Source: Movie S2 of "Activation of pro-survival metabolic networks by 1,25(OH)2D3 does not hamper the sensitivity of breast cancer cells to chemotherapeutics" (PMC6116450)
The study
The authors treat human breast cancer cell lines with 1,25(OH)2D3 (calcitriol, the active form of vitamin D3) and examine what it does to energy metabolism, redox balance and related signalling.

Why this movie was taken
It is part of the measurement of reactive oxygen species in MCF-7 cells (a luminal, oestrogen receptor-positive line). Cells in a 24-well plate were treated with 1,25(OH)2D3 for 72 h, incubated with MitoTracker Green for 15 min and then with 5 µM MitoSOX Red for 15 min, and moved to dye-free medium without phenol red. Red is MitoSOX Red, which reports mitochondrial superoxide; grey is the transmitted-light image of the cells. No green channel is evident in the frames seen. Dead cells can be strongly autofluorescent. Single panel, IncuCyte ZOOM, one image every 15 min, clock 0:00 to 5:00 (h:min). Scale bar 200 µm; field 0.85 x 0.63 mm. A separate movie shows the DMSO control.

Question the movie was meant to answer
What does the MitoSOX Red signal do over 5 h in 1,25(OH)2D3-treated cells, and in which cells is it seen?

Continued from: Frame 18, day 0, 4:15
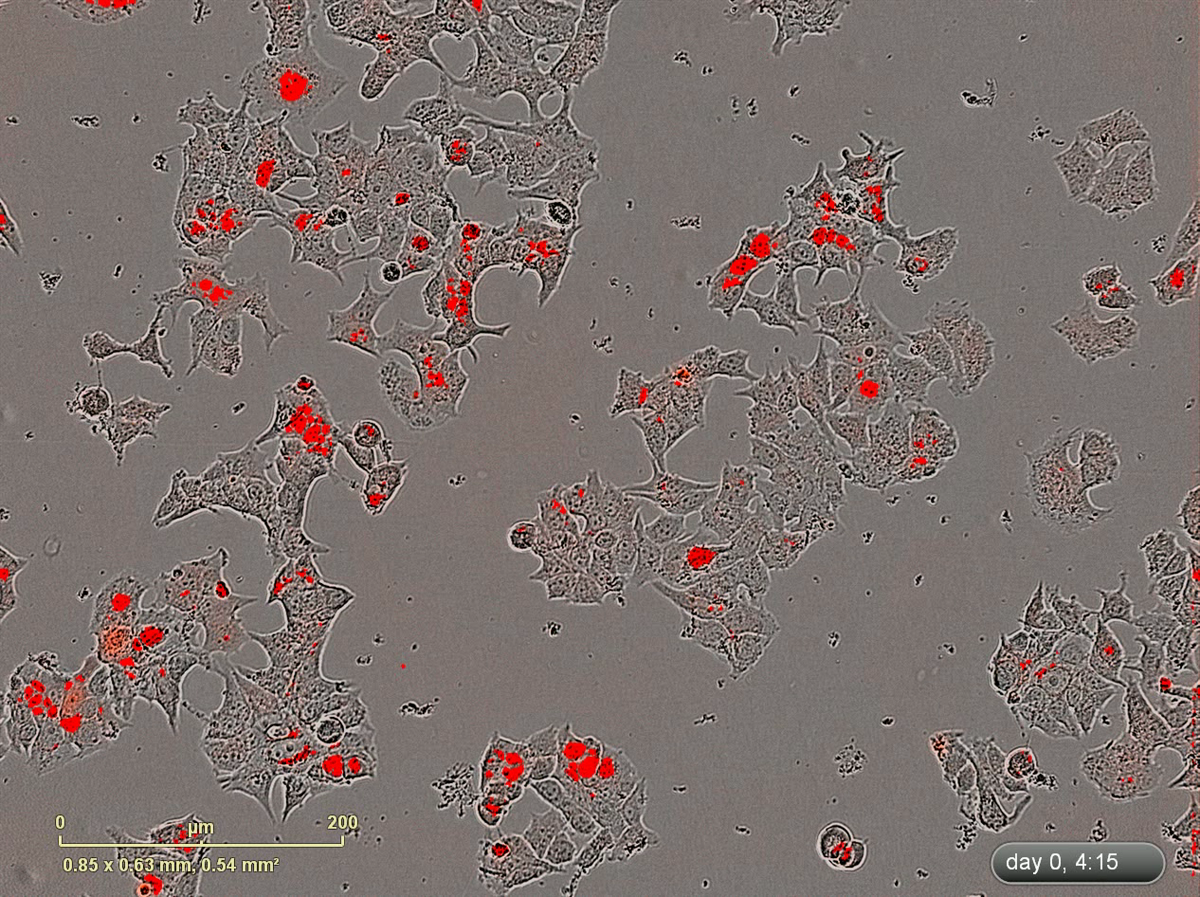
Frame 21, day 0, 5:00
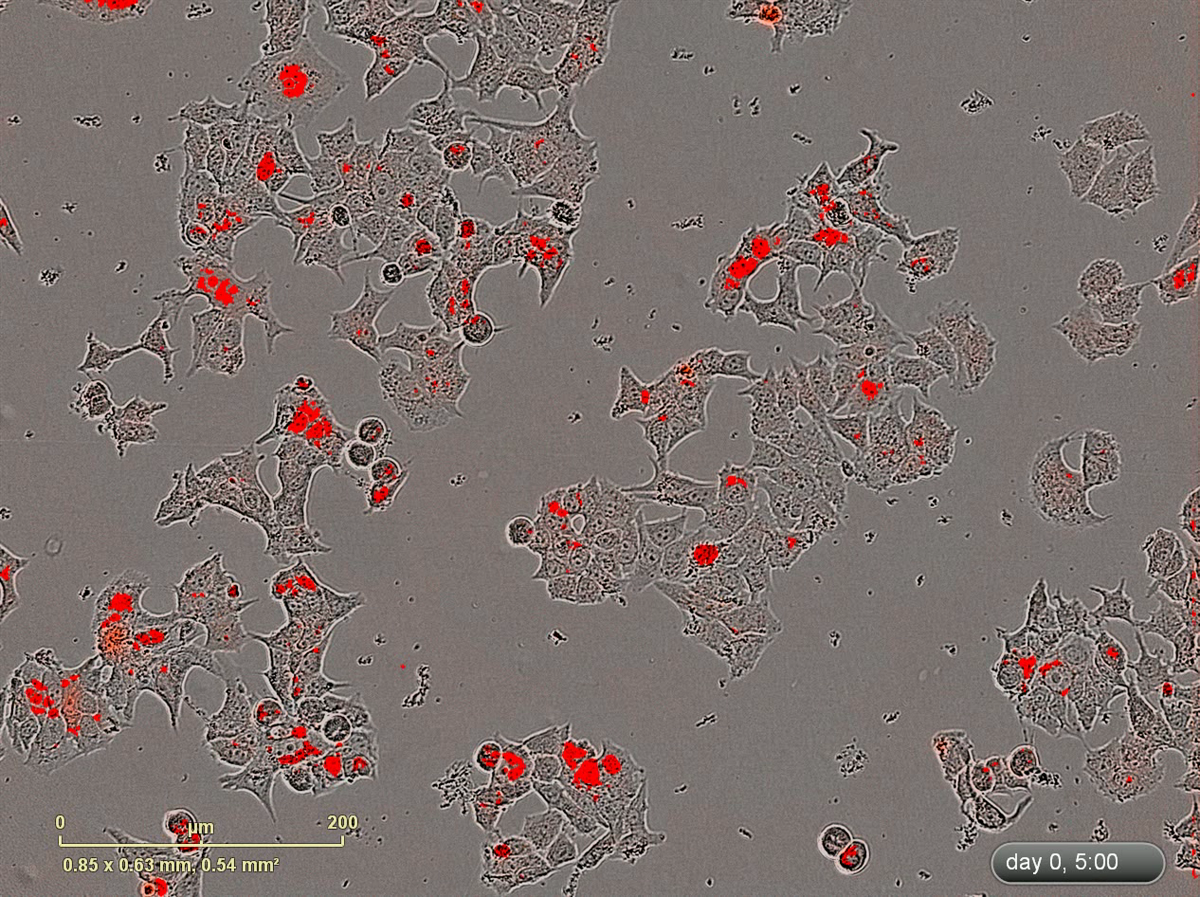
Mitochondrial superoxide has probably contributed to a lasting but very uneven MitoSOX label by 5 h. The lower-right island goes from faint spots to larger clumps by 4:30 and keeps them, and one cell in the left part of the central island gains signal that persists, so detectable oxidation is still spreading to some attached cells. The large clumps in the isolated spread cell below the upper-left island grow, shrink and grow again within 45 min. Most labelled cells fall together from 4:30 to 4:45, so a small focus change probably adds to that dip.

The far-right daughters become almost unlabelled by 4:30 and stay so as they flatten, perhaps because partitioned and dispersed mitochondria fall below the display threshold.

More cells round up, labelled and unlabelled, including a cluster beside the left-central island; their fates remain open. A spindle-shaped cell at the far left that had rounded develops a cleft by 5:00, perhaps dividing. Near the bottom, both cells of the pair are now round, the second having rounded later, and label stays in the first. In the lower-left island one unlabelled cell has stayed round for about 2 h, longer than the roughly 75 min the far-right cell was round before it cleaved. A diffuse bright body at the top may be dying and autofluorescent, but most label lies in attached cells. In the DMSO movie, the labelled area at 5 h is about a third as large.

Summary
MCF-7 mitochondria leak superoxide, which oxidises retained MitoSOX; the oxidised dye fluoresces strongly on nucleic acid (PMC6278870). Signal therefore combines dye uptake, oxidation, retention and location, and is not an instantaneous superoxide reading. After 72 h of calcitriol, cells remain mostly attached in cohesive islands. At 0:00 only a few cells are labelled. By 0:45–1:15 many attached cells light up, and the labelled area reaches about half its 5 h value by 0:45. By 2:45 label reaches more cells, including some in the previously dim central island. From then to 5:00 the total is nearly flat: individual cells gain, hold, lose or regain signal. These changes are mostly not shared between cells, so they suggest redistribution or local movement within cells more than a focus drift of the whole field, although a dip at 4:45 is shared. The cell cycle continues, with at least ten probable divisions in labelled and unlabelled cells. A labelled far-right cell is round from 2:45, pinches at 4:00, and its daughters are almost unlabelled by 4:30; in the bottom island, both probable daughters are strongly labelled. Several cells round late with unknown fates.

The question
MitoSOX signal rises from a handful of cells at 0:00 to many by 1:15, spreads further by 2:45, and persists unevenly to 5:00. It appears mainly in attached, spread cells with intact outlines, and also in some round cells, including dividing ones. A few shrunken or diffuse bodies are bright, where death and autofluorescence may contribute, but they do not account for the rise. Many cells stay dim throughout. In the DMSO movie the signal also rises, but later and less: at one display threshold, the treated field has about four times the labelled area at 2:45 and three times at 5:00, although cells cover slightly more of the DMSO field. So some of the rise happens without calcitriol, and the excess fits greater superoxide after treatment. This is one field per condition, with display scaling not known to match, so uptake, dye export or membrane potential could contribute. Nor does the movie prove that every signal is mitochondrial.

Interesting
First, neighbours differ persistently: a large flat upper-left cell stays labelled from 1:15 to 5:00, while a small upper-right island stays dark. Stable differences in membrane potential, dye export or antioxidant capacity could explain this. The pattern is clear, its cause unknown. Measure TMRM, mitochondrial mass and SOD2 in the same cells, and confirm superoxide by HPLC of its specific product.

Second, label first appears on nucleolus-like bodies in one cell, and compact label turns diffuse within 15 min in others, sometimes reversing. Displaced dye bound to nucleic acid is a reasonable explanation (moderate to low confidence); local focus or image processing could add to the switching. Confocal imaging with nuclear and mitochondrial markers, lower dye doses and FCCP would test this.

Third, bright label often fades around mitosis, but bottom-island daughters are bright again within an hour. Meanwhile, round cells accumulate beside the left-central island by 5:00, a lower-left cell stays round for about 2 h, and the two cells of the bottom pair, already adjoining at 0:00, round one after the other. Mitotic delay, weakened adhesion or dye/light stress are possible (low confidence). Track histone-labelled cells with a death marker, with and without calcitriol, dye and illumination.

